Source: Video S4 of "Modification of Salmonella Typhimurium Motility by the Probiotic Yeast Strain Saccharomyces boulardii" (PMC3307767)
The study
The authors infect human colonic T84 cells with Salmonella enterica serovar Typhimurium, alone or with the probiotic yeast Saccharomyces boulardii, film the bacteria by time-lapse video microscopy, and measure their speed and the straightness of their paths.

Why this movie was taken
It illustrates the tracking method. Labels in the frames give the cells (T84), the bacteria (Salmonella Typhimurium), the software (ImageJ) and the plugin (MTrackJ). Single phase-contrast panel, 40x objective, no fluorescent marker; sub-confluent T84 cells were used for tracking. No yeast is named in the labels, so this is probably the bacteria-alone condition, but the caption does not say; strain and time after infection are also not given. A person follows a bacterium by hand while it stays in the focal plane; the numbered line is the software's overlay and the arrow is a mouse pointer. Acquisition interval in the study was about 0.1 s or less; no clock is printed, and many movie frames are repeats, so playback may not be real time. Scale bar 5 µm.

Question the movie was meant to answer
How does an individual bacterium move through the field, and what path is recorded when it is tracked by hand?

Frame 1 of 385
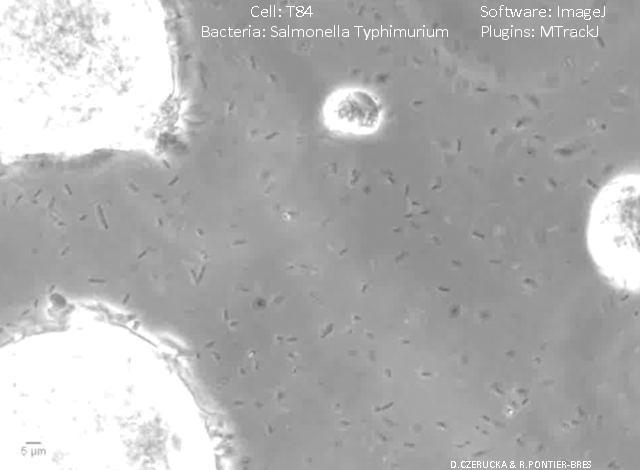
Salmonella Typhimurium is sharing a thin layer of medium with human colonic T84 cells, and the open space between the epithelial cells is where its swimming can be followed. The T84 cells form thick, phase-bright islands with ruffled or debris-laden margins. The smaller rounded bodies are probably single or loosely attached cells. The bacteria are rods mostly 2–4 µm long. A few are longer, and one V-shaped pair touching at one end may be freshly divided sisters, though chance contact would look the same.

In other work, Salmonella swims with several flagella driven by the proton-motive force. Counterclockwise rotation bundles them for a smooth run, and clockwise switching of some motors breaks the bundle and reorients the cell in a tumble. Near a surface, hydrodynamic drag bends runs into arcs and keeps swimmers close to it, which raises their chance of meeting a host cell. Flagella are too thin to see here.

The bacteria are now dispersed and point in many directions, with no obvious crowding at the T84 edges. Sharp rods lie in the focal plane, while blurred or dot-like ones are probably above or below it, or tilted on end. One still frame cannot separate swimmers from drifting or attached cells, and no track has begun. Following one bacterium will test its speed and straightness.

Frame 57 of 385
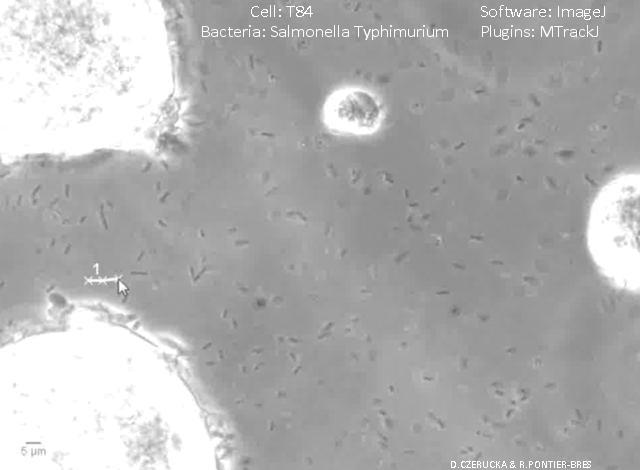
The tracked Salmonella is swimming under its own power in a nearly straight run. This rod, one of the longer ones, lay near the lower T84 island and has moved about 14 µm, two to three body lengths, across the gap toward the V-shaped pair in similar steps. Flow is unlikely, because the V-shaped pair and a long rod nearby hold their places. The body tilts slightly and levels again while its heading barely changes, as expected if it wobbles against a rotating flagellar bundle; in Salmonella the bundle is known to push the body off its axis during a run (PMC6126814). No tumble is visible, and no surface-induced arc shows over this short path. The hand-placed points follow the cell's rear and lag one position behind it. Speed stays uncertain because frames repeat.

Swimming is not uniform: many neighbours only pivot or jiggle, probably tethered, stuck or moved by Brownian motion. The V-shaped pair changes its angle while its lower tips stay close; joined sisters, or two separate cells lying side by side, both remain possible.

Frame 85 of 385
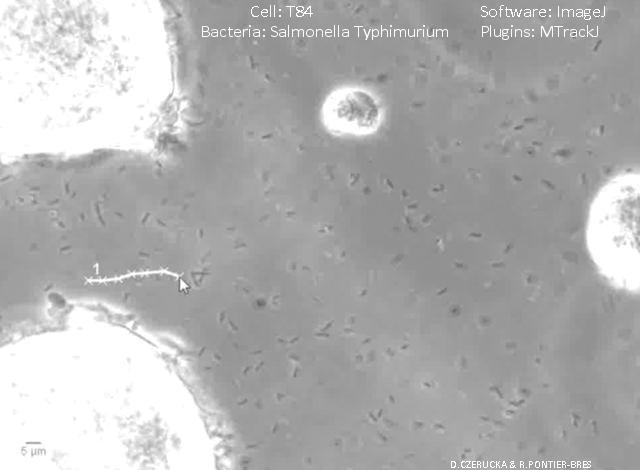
The tracked Salmonella keeps running without a visible tumble, and it has now reached the V-shaped pair. Its rear has advanced about 20 µm in four similar steps of roughly 5 µm, so propulsion is steady, which is consistent with a flagellar bundle that stays together. The pair stays almost in place, which again argues against flow. Its lower tips part by a micrometre or less early in this stretch and its arms swing separately, so a firm link between the two cells is doubtful.

The recorded path rises slightly and then bends down near its end. Much of that bend is probably body wobble: the rod's front tilts up and its rear dips while its centre moves only a little off line. Marking the rear therefore exaggerates the turn, and a modest steering change near the surface remains possible.

The rod now lies across the open arms of the V, closing them into a triangle. It may be colliding with them or passing just above or below, which phase contrast cannot separate. Whether it keeps its heading beyond the pair will help to tell.

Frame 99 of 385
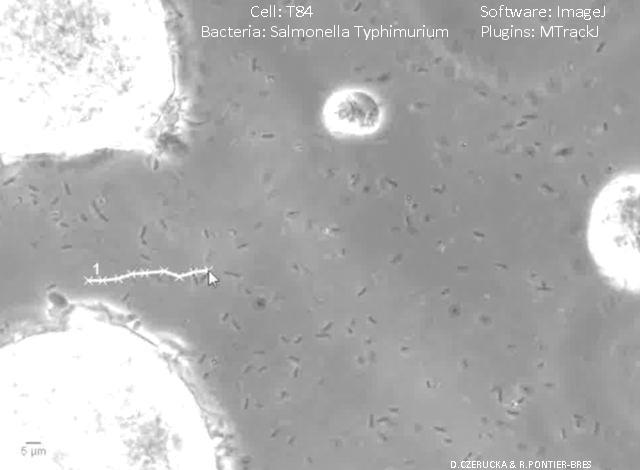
The tracked Salmonella has swum past the V-shaped pair without pausing or reorienting, so its run continues. The rod advanced about 10–11 µm in two similar steps and left the pair behind, still almost in place. A firm collision would probably have stalled or deflected the rod or pushed the pair. It therefore most likely passed just above or below them, although a glancing touch cannot be excluded.

The recorded path recovers from its dip and returns close to the original line. This favours body wobble over the steering change considered earlier, because the cell's overall heading has hardly altered. Flagellar thrust probably remains steady, with no sign of a tumble.

If each step of about 5 µm is one acquisition of 0.1 s, the speed would be about 50 µm/s, within the 25–55 µm/s cited for Salmonella (PMC3406100); the true step interval remains unknown. A second bacterium ahead of the track swims too: it covers about 13 µm in two similar steps, heading obliquely back toward the small rounded T84 cell. Two swimmers crossing the same medium on different headings, while a rod below that T84 cell mainly pivots in place, cannot both be carried by one flow.

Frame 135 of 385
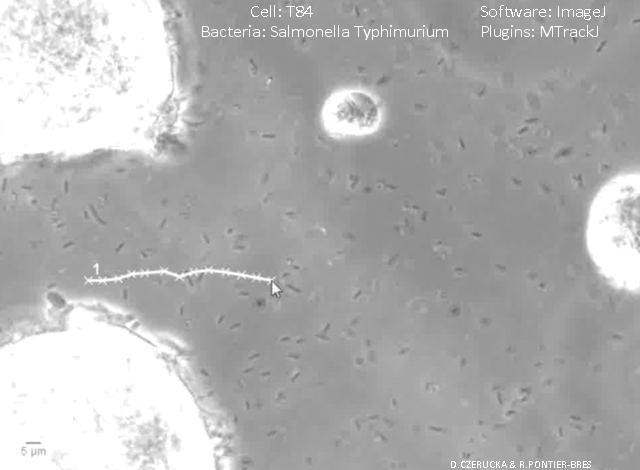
The tracked Salmonella is still in the same run, but its course is now bending gently. It swims about another 20 µm in four steps of roughly 5 µm, with no pause or sharp turn, so thrust stays steady and no tumble is visible. Over the last several points its slightly rising path has turned into a shallow descent.

Unlike the earlier one-point dip, this bend persists, and the body now tilts along the new heading. My preference for wobble over steering therefore holds for the dip, but not for the whole path. Rotational Brownian motion or drag from a nearby surface could cause the curve; the arc is too short to tell.

The cell has still covered about 60 µm net along a path only slightly longer, so its straightness remains close to 1. A rod near the small rounded T84 cell shifts by only 1–2 µm as it tilts, more like a cell jostled by Brownian motion than one fixed in place. A loose neighbour that is not swept along makes flow an even poorer explanation for this travel.

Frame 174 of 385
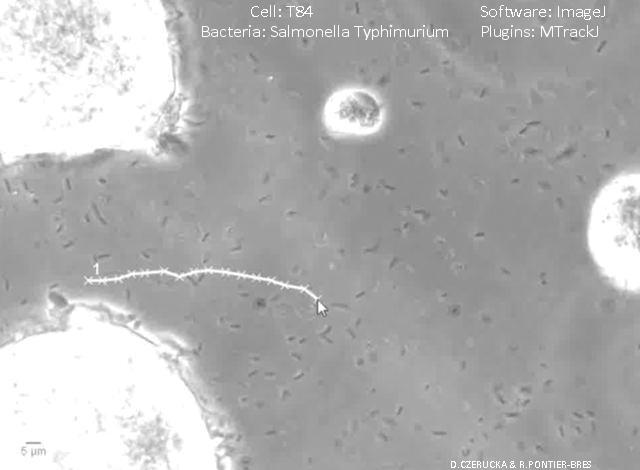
The tracked Salmonella keeps swimming at a steady pace on a shallow descending course, and the sharp corner now recorded in its path is mostly body wobble, not a tumble. Its centre advances about 15 µm in three similar steps of roughly 5–6 µm, with its heading changing only slightly.

The rod first tilts steeply, so its rear rides high, then levels, so its rear drops. Because the marks follow the rear one position late, that rocking becomes a kink. An off-axis flagellar bundle would probably rock the body this way without interrupting thrust; a tumble should have slowed the cell or sent it off on a new heading.

The earlier gentle bend persists without tightening into a circle. Rotational diffusion or weak surface drag remain possible causes. Net travel is now roughly 75 µm, with straightness still near 1. The V-shaped pair stays behind almost in place, so swimming still explains the travel better than flow.

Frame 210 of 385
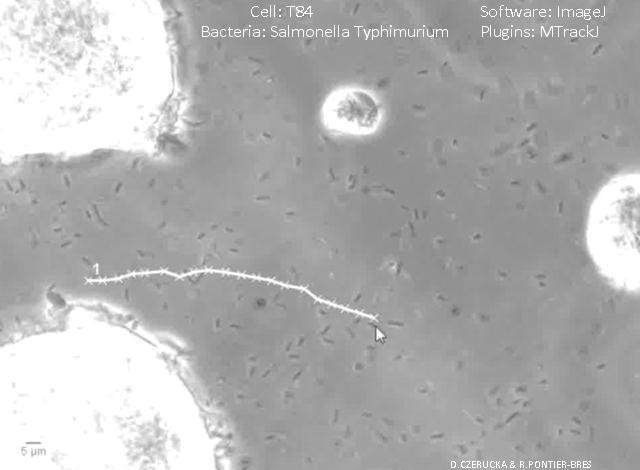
The tracked Salmonella is still driving forward in the same run and has settled onto a straighter course. Its rear has advanced about 20 µm in four similar steps of roughly 5 µm, with no stall or abrupt reorientation. Its flagellar bundle has therefore probably stayed together.

The kink is followed by an almost straight descent, slightly steeper than the one before it. This supports wobble rather than a tumble, but the lasting change of several degrees means a small real turn contributed too. The body still tilts and levels around this line of travel, as before. Steady circling should have kept bending the path, so this straight stretch weakens strong surface drag and makes rotational diffusion more likely.

The swimmer passes within a few micrometres of a short rod that stays almost in place, so neither flow nor shared drift carries it along. Net travel is now close to 100 µm, with straightness still near 1.

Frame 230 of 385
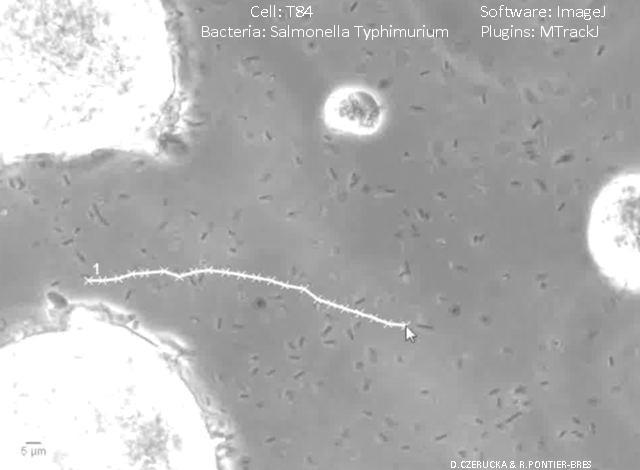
The tracked Salmonella is still in its run, but its course is now turning gently back toward level. Its centre advances about 10 µm in two similar steps of roughly 5 µm, with no stall or sharp reorientation, so the flagellar bundle is probably still together. The centre itself now travels at a shallower angle than before and the last recorded points flatten too, so this is a small real change of heading, not just body wobble.

This turn is opposite to the earlier downward bend. A swimmer circling near a surface should keep curving the same way, so the reversal favours rotational diffusion, although a brief, partial loosening of the bundle is possible. The rod remains sharp, so it is swimming nearly parallel to the focal plane.

Beside the T84 island ahead, another rod swings its axis while its position barely changes, as a tethered or Brownian cell would. The swimmer's net recorded travel is now about 105 µm, with straightness still near 1.

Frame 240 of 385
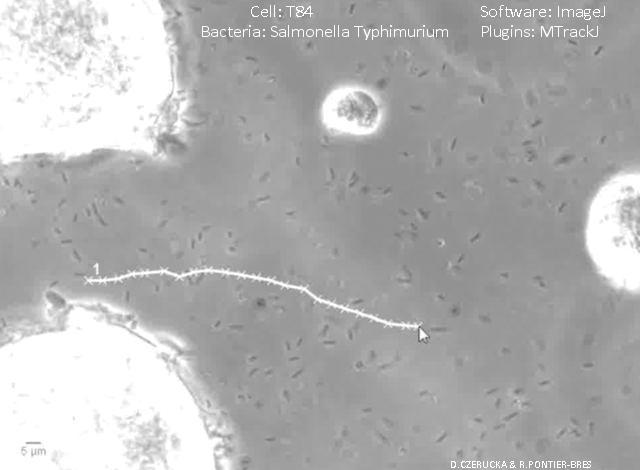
The tracked Salmonella continues its run, swimming about another 5 µm, roughly one body length, without stalling or turning sharply. The rod was tilted slightly downward and is now almost level, but its centre still descends at a shallow angle. Part of the recent flattening is therefore body wobble, although the course remains gentler than the earlier descent, so a small real turn still fits. Steady flagellar thrust, with the bundle probably intact, explains this better than a tumble. The rod is slightly fainter, perhaps because it is leaving best focus. Its recorded net travel is now about 110 µm, with straightness still near 1.

Elsewhere, below the T84 cell ahead, a sharp upright rod disappears while a nearly horizontal one appears about 8 µm away. It may be one bacterium that moved and reoriented, or two crossing the focal plane. Several nearby bodies hold their positions, again arguing against bulk flow.

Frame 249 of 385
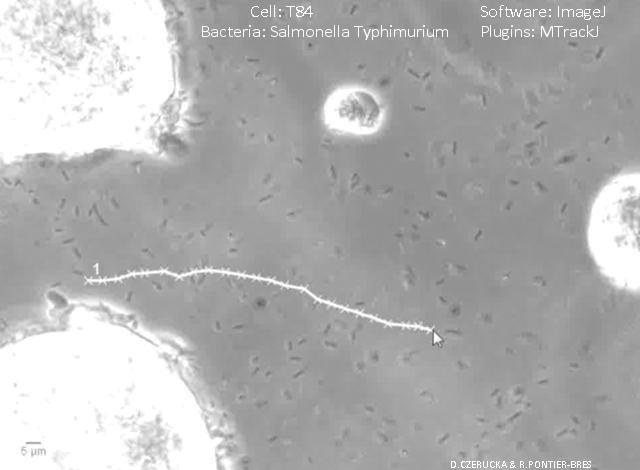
The tracked Salmonella continues the same run, advancing another 5 µm or so (about one body length) with no stall or sharp turn. Its body dips slightly from nearly level while its centre keeps descending gently. This fits continued rocking around a steady course, probably driven by an intact flagellar bundle, rather than a new turn. The rod is still faint but clearly outlined, so it has not left the focal plane. Recorded net travel is about 115 µm, with straightness still near 1.

Below the T84 cell ahead, the nearly horizontal rod noted earlier disappears, and a similar one lies about 4 µm back toward the tracked swimmer. If it is the same bacterium, it is moving against the tracked cell's direction, which would argue strongly against flow; two cells crossing the focal plane could look alike. The T84 islands hold still to about 0.2 µm, so movement of the field adds almost nothing to the swimmer's travel.

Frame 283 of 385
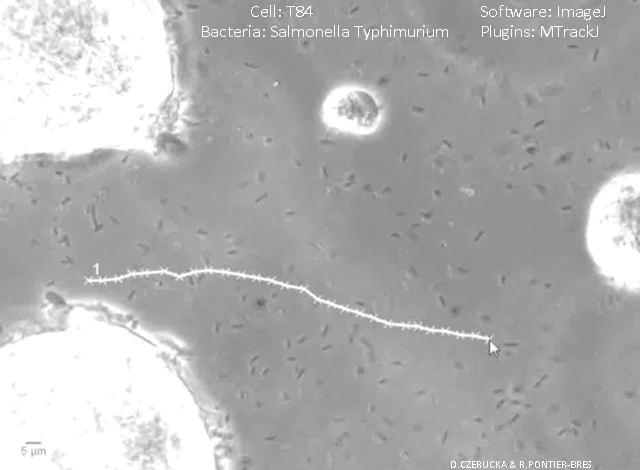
The tracked Salmonella stays in the same run, now with an almost straight, gently descending course. Its centre advances about 20 µm in four similar steps of roughly 5 µm, without a stall or sharp turn, so thrust is steady and the flagellar bundle has probably stayed together. The body tips progressively nose-down and then snaps back to level, yet the path hardly bends. This again points to rocking about the swimming axis rather than a tumble. The recent flattening of the course has held, supporting a small real turn there, with rotational diffusion still a likely cause.

Other bacteria travel on different headings. Above the V-shaped pair, one covers about 25 µm in four steps of roughly 6 µm, climbing away from the recorded track. Below the T84 cell ahead, the nearly horizontal rod keeps moving back against the tracked cell, by 3–4 µm in each of two more steps, so it was probably one bacterium all along. Meanwhile a short rod beside that T84 cell pivots from steep to nearly horizontal without travelling. No single flow could produce all of this. The swimmer shows no turn toward that T84 cell. Its recorded net travel is now about 135 µm, with straightness still near 1.

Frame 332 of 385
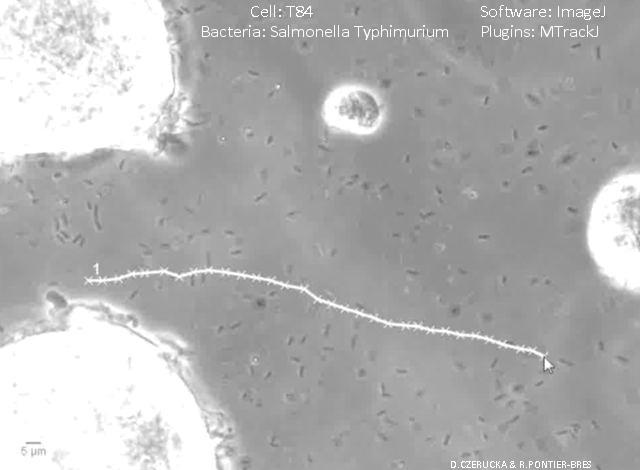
The tracked Salmonella is still running, but its course has turned gently downward again. It swims about 20 µm in four similar steps of roughly 5 µm, without a stall or abrupt reorientation, so thrust stays steady and the flagellar bundle is probably intact. This time the body does not snap back to level: it stays nose-down while its centre descends more steeply, so a real change of heading, on the order of 10°, has joined the rocking. The rod is fainter at the last step, so it is probably starting to leave the focal plane.

The path has now bent down, flattened and bent down again. Such meandering fits rotational diffusion better than steady surface circling, though brief bundle disturbances remain possible. The new heading carries the swimmer past the T84 cell ahead rather than toward it, so no attraction is evident.

Between the track and that T84 cell, a rod pivots from oblique to horizontal while moving less than 2 µm, probably jostled by Brownian motion or loosely tethered. Far behind, the two rods of the former V now stand almost parallel, 3–4 µm apart, so they are most likely separate cells and not joined sisters. Net recorded travel is just over 150 µm, with straightness still near 1.

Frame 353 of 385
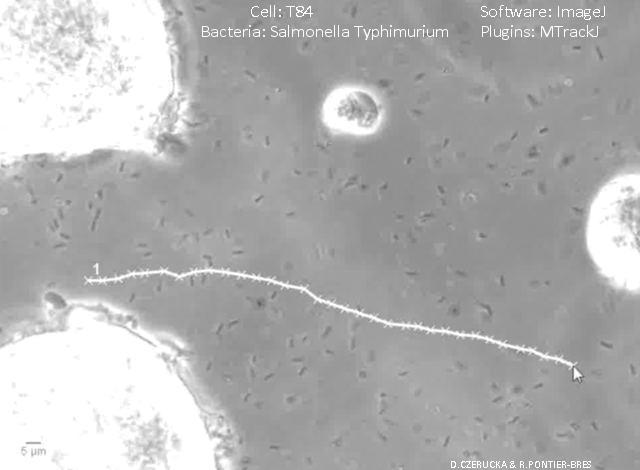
The tracked Salmonella keeps its run for about two more body lengths while it fades out of the focal plane. It advances about 10 µm in two steps of roughly 5 µm, holding the steeper descent noted before, with no stall or sharp turn. That heading has now lasted, which supports a small real turn rather than rocking alone.

The rod turns fainter with each step. After the second step it is a pale body with roughly half its earlier contrast, yet it lies just where the next step should bring it, ahead of the last recorded point. Two sharper rods nearby are off its line. Swimming up or down explains this gradual fading better than stopping, since a stalled cell should stay visible and in place. Losing the cell from focus would end the track without any tumble.

Net recorded travel is about 165 µm, with straightness still near 1. Because tracking needs cells that stay in focus, it probably favours runs parallel to that plane.

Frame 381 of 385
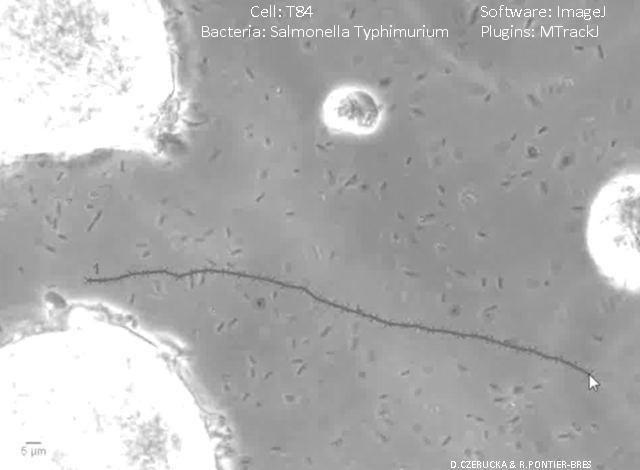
The tracked Salmonella has finished its recorded run without a visible tumble. The track gains one last step of about 5 µm on the same steep descent, and this mark falls on the rear of the pale body seen before, so propulsion and heading held to the last mark. In the image now showing no sharp rod lies ahead; at most a very faint blur sits about 4 µm beyond the pale body, too weak to call a cell. Swimming out of focus remains the best explanation.

The whole path spans about 170 µm net with straightness near 0.98. It meanders gently, as rotational diffusion would produce, and ends roughly 30 µm from the nearest T84 cell, with no sign of attraction or contact.

Between the track and that T84 cell, a second upright rod appears about 5 µm from one that stays put, perhaps having swum into focus. Many other bodies keep their places, so this was active swimming rather than flow. One chosen swimmer cannot represent the whole population.

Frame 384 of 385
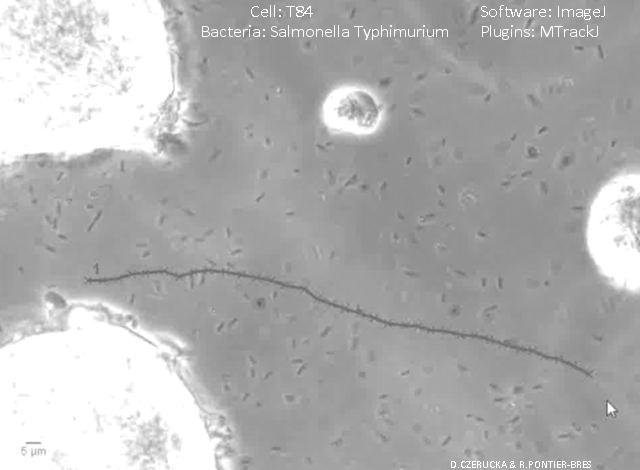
The Salmonella shows no further movement here: every bacterium, including those that pivoted earlier, holds exactly the same position and angle, so this is the same acquired image repeated and not a pause in swimming.

The pointer has moved off the end of the track, which removes the doubt about a hidden cell: no rod lies there. A small smudge touching the last mark belongs to the drawn line, because it appears only when the line is redrawn while the bacteria stay the same. The cell leaving the focal plane remains the best reason for the track to end, and nothing suggests a tumble or capture by a T84 cell.

The final record is therefore one long, gently meandering run of about 170 µm, cut short by the depth of focus and not necessarily by the bacterium's behaviour.

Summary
Salmonella shares the medium between islands of T84 cells, and its swimmers cross the gaps by flagellar propulsion. In other work, bundled flagella drive a run and unbundling causes a tumble; the flagella are not visible here. At frame 1 the bacteria are dispersed, with no track. By frame 57 one long rod near the lower T84 island is swimming in steps of about 5 µm. It passes a V-shaped pair by frame 99, bends gently downward by frame 135, and leaves a kink by frame 174 that is mostly body wobble. Its course straightens by frame 210, flattens around frames 230–283, and steepens again by frame 332. The rod then fades, is still just visible in frame 353, and has left focus when the track ends by frame 381; frame 384 repeats the same image. At least two other bacteria swim on different headings (frames 85–108 and 240–283), about 6 µm per step, while most neighbours pivot or shift only slightly, so swimming, not flow, carries this cell. The arms of the V drift apart and become parallel, so the pair was most likely two separate cells. The T84 cells hardly change.

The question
The tracked bacterium moves in one long, gently meandering run, with similar steps and no visible stall, reversal or tumble. The hand-made path is about 170 µm long, with straightness near 0.98 (frames 57–381; whole path in frame 384). The marks follow the rear, one position late, so body rocking adds small false corners (frames 85 and 174). The movie answers the question clearly for this cell's path, but only partly for bacteria in general: many others do not travel, and tracking favours cells that stay in focus. Speed is uncertain. At 0.1 s per step it would be about 50 µm/s, within the 25–55 µm/s cited for Salmonella (PMC3406100), but the true interval is not shown.

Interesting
1. The swimmer shows no tumble over 34 recorded steps, some 3.4 s if each is 0.1 s. Salmonella runs in other work average about 1 s, with some of 2–3 s (PMC8390861), so its tumbling may be suppressed, or the observer may have chosen a smooth swimmer. Confidence is low. Automated tracking of all cells, alongside a smooth-swimming *cheY* mutant, would test this.

2. The swimmer stays near one focal plane but bends both ways instead of circling. It is about 5 µm long, and on glass long Salmonella swim wider arcs than short ones (median radius about 96 against 39 µm for dividing and single cells, PMC9325389), so its length may help keep it straight. Even that arc would have turned it by about 100° here, far more than is seen, so it may also swim away from the wall or be steered by two nearby surfaces, with rotational diffusion causing the meander. The lack of circling is clear; the cause is uncertain. Three-dimensional tracking of long and short cells in chambers of different depth would help.

3. Most bodies stay put: from one acquired image to the next, about 84% have a body within 2 µm of the same place, against 8% by chance. Yet most are not fixed, because the mean squared shift of isolated ones grows about sevenfold over 12 steps, while two dark spots stay still to about 0.1 µm. This fits non-swimming cells in Brownian motion better than firm attachment, with a minority confined as tethered cells would be. Confidence is high that they do not swim, moderate for the cause. Faster imaging with flagella-less and paralysed-motor mutants would separate these.

